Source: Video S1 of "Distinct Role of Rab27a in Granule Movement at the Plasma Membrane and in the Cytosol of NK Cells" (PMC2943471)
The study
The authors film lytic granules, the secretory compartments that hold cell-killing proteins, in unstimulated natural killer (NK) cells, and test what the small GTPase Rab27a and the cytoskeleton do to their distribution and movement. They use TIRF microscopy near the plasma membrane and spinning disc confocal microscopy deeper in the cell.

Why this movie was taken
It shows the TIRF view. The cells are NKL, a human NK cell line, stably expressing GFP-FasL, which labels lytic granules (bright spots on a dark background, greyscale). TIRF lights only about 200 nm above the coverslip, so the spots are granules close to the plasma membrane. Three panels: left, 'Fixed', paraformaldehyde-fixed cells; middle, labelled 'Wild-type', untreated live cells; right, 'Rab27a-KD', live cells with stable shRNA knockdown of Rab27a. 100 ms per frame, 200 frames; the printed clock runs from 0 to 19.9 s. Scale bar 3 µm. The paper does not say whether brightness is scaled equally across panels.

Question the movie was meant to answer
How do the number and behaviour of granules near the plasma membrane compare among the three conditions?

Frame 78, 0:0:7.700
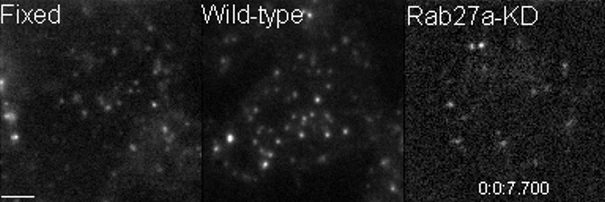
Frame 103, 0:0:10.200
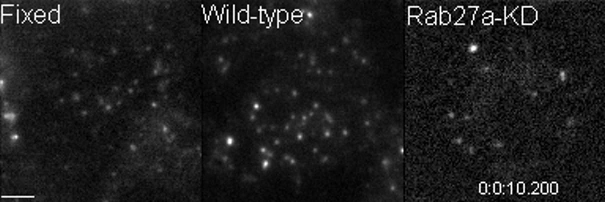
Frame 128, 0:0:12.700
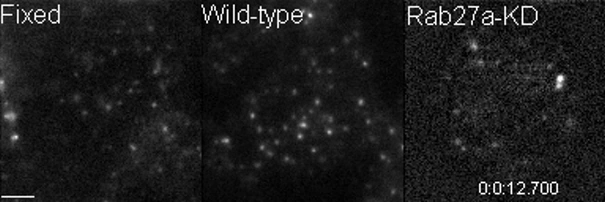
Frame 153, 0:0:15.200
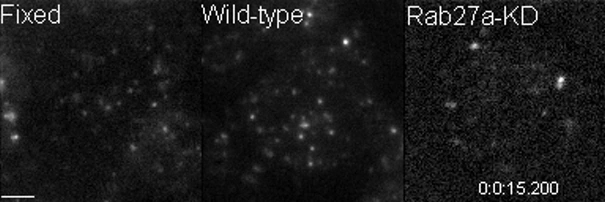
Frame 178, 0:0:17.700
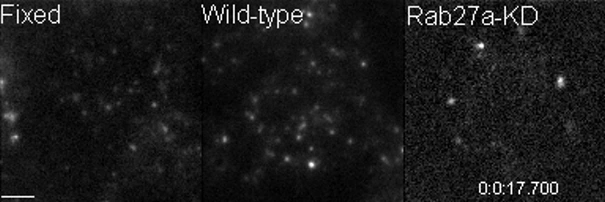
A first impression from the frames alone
One cortical site stays occupied for about 13 s while its brightness rises, falls and rises again. Seen: a granule appears at this site at about 6.8 s, is very bright to about 11 s, dims by 12.7 s, but a spot can still be picked out at nearly the same place in the later sheets (13.0, 14.2, 14.7, 15.3, 16.4, 17.6, 18.7, 19.9 s), brighter again late on. The notes called the capture temporary, but the site itself looks persistent. Inference: either one tethered granule moves up and down on a flexible tether, or a cortical site (actin gap, microtubule end, effector patch) is refilled by successive granules. Established: in a name like GFP-FasL, GFP probably sits on the cytosolic N-terminus of this type II protein, so granule pH should affect its brightness little and depth is the likelier cause.

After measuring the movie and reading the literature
A killer-cell granule lingers, dims and brightens
In one live killer cell, one bright granule spot, probably a tight pair for part of the time, stays visible near the membrane for 13 seconds without a gap while it wanders, fades and partly brightens again, as roughly half of the long-lived spots in the same cell also do.

Lytic granules in resting NK cells come and go near the membrane. The first reader saw one light up at about 6.8 s on the left flank of the wild-type cell and thought its site stayed occupied, either by one tethered granule that bobs or by successive granules.

What cannot be tested comes first. There is one wild-type TIRF cell, no depth calibration and no actin, microtubule or effector label. Cause and mechanism therefore remain inference, and the other movies opened are 3D renderings that cannot help.

The persistence is real. The spot is fitted in 133 of 133 frames from 68 to 200, never reaches background, and never jumps more than 0.15 µm. That rules out refilling after an empty gap. Its light falls at least 3.8-fold and recovers 1.7-fold; 40 frames are clipped, so the peak is unknown.

The description needs correcting. The spot has dim neighbours about 1.2 µm away, and wanders over 0.76 µm after two still seconds. It is also not always single: in frames 142-186 it is two-lobed in 42 of 45 frames, against 59 of 296 brightness-matched detections elsewhere in the cell. The same test splits 91 of 178 fixed detections, so a pair is probable rather than proven.

The best reading, about 65%, is a granule with a companion for some of the time, loosely held in the submembrane layer and changing depth by perhaps 0.1-0.2 µm. Fixed spots never recover this way, the summed reference spots do not follow it, and the GFP faces the cytosol. Against it, single reference spots correlate anywhere from -0.43 to +0.35, and a gapless exchange of two granules (about 25%) would also give such a trace. No fusion cloud appears.

The behaviour is ordinary for this cell. A dip and recovery of at least 1.7-fold occurs in 16 of 31 long wild-type tracks, or 12 of 29 with stricter linking; dips as large as this one occur in 11 of 31 or 8 of 29. The knockdown has too few tracks to compare.

The paper plots movement classes and lengths, and in what I read no membrane brightness or dwell. Long continuous dwell with mobile spells is published for T-cell lytic granules, and brightness change from small axial movement is reviewed for insulin granules. What is left is one more instance in a resting NK line, not evidence for special cortical sites.

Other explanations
(a) Refilling after the site empties: came out against. 0 of 133 frames without a spot, no jump above 1.55 px. About 4%.
(b) Two granules sharing or exchanging the area without a gap as the main cause of the brightness history: for, the second lobe at 119-125 and two lobes in 42 of 45 frames 142-186 against 59 of 296 matched wild-type detections; against, fixed spots score 91 of 178, and identities cannot be followed below the resolution limit. About 25%.
(c) Fusion or kiss-and-run: against, as the centre fades all rings out to 13 px fade with it and no ring brightens; clipping limits this test in the bright phase. About 2%.
(d) Bleaching, focus or display artefact as the whole explanation: bleaching contributes (references fall from 424 to 277) and clipping hides the peak, but neither makes this spot recover while the summed references fall. About 4%.
(e) A special cortical site (actin gap, microtubule end, effector patch): not tested, no marker; the wander of 0.76 µm speaks against a small fixed point. It could coexist with the above, so it has no separate share.

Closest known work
Nearest opened: PMC4546685 (passages), TIRF of lytic granules in activated human T cells at 10 Hz. Same: continuous membrane dwell from under 1 s to 239 s (mean 28.5 s for fusing granules), low mobility broken by short spells of greater mobility. Differs: T cells, activated, granzyme B-mCherry, no brightness-versus-depth analysis in the passages read. Left as new: only this instance in a resting NK line, with brightness dips counted in one cell.
PMC9478610 (passages), review of insulin granules: small axial movements cause marked TIRF brightness changes; submembrane residence from under 1 s to over 25 s; residence may reflect cortical actin. Same optics and behaviour, other cell type.
PMC5835143 (passages) and PMC3172191 (passages): actin and lytic granules in activated NK cells; clearances appear and vanish independently of granules. Differ: no single-granule brightness trace in the passages read.
PMC5360256 (search listing only): vesicle tethers in PC12 membrane sheets; a lead, not a test.

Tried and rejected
Refill after a gap: 0 empty frames of 133. Whole-field focus or lamp change: not followed by the summed references. Chance occupancy: random wild-type positions are occupied 11% of the time and 1.75% reach 95%, but fixed panels give 6.75%, so this shows only that spots persist, not that sites are special. Rarity: rejected, 16 of 31 or 12 of 29 wild-type tracks also dip and recover. Fusion cloud: none seen. Counting granules by two-spot fitting: not decisive, as fixed spots are also often split; BIC favours two spots even for most controls, with median gains of 20-26 against 84 here. KD comparison: too few tracks (1 of 7, or 1 of 3) and near-bottom tracks are clock digits. Other movies: no usable view.

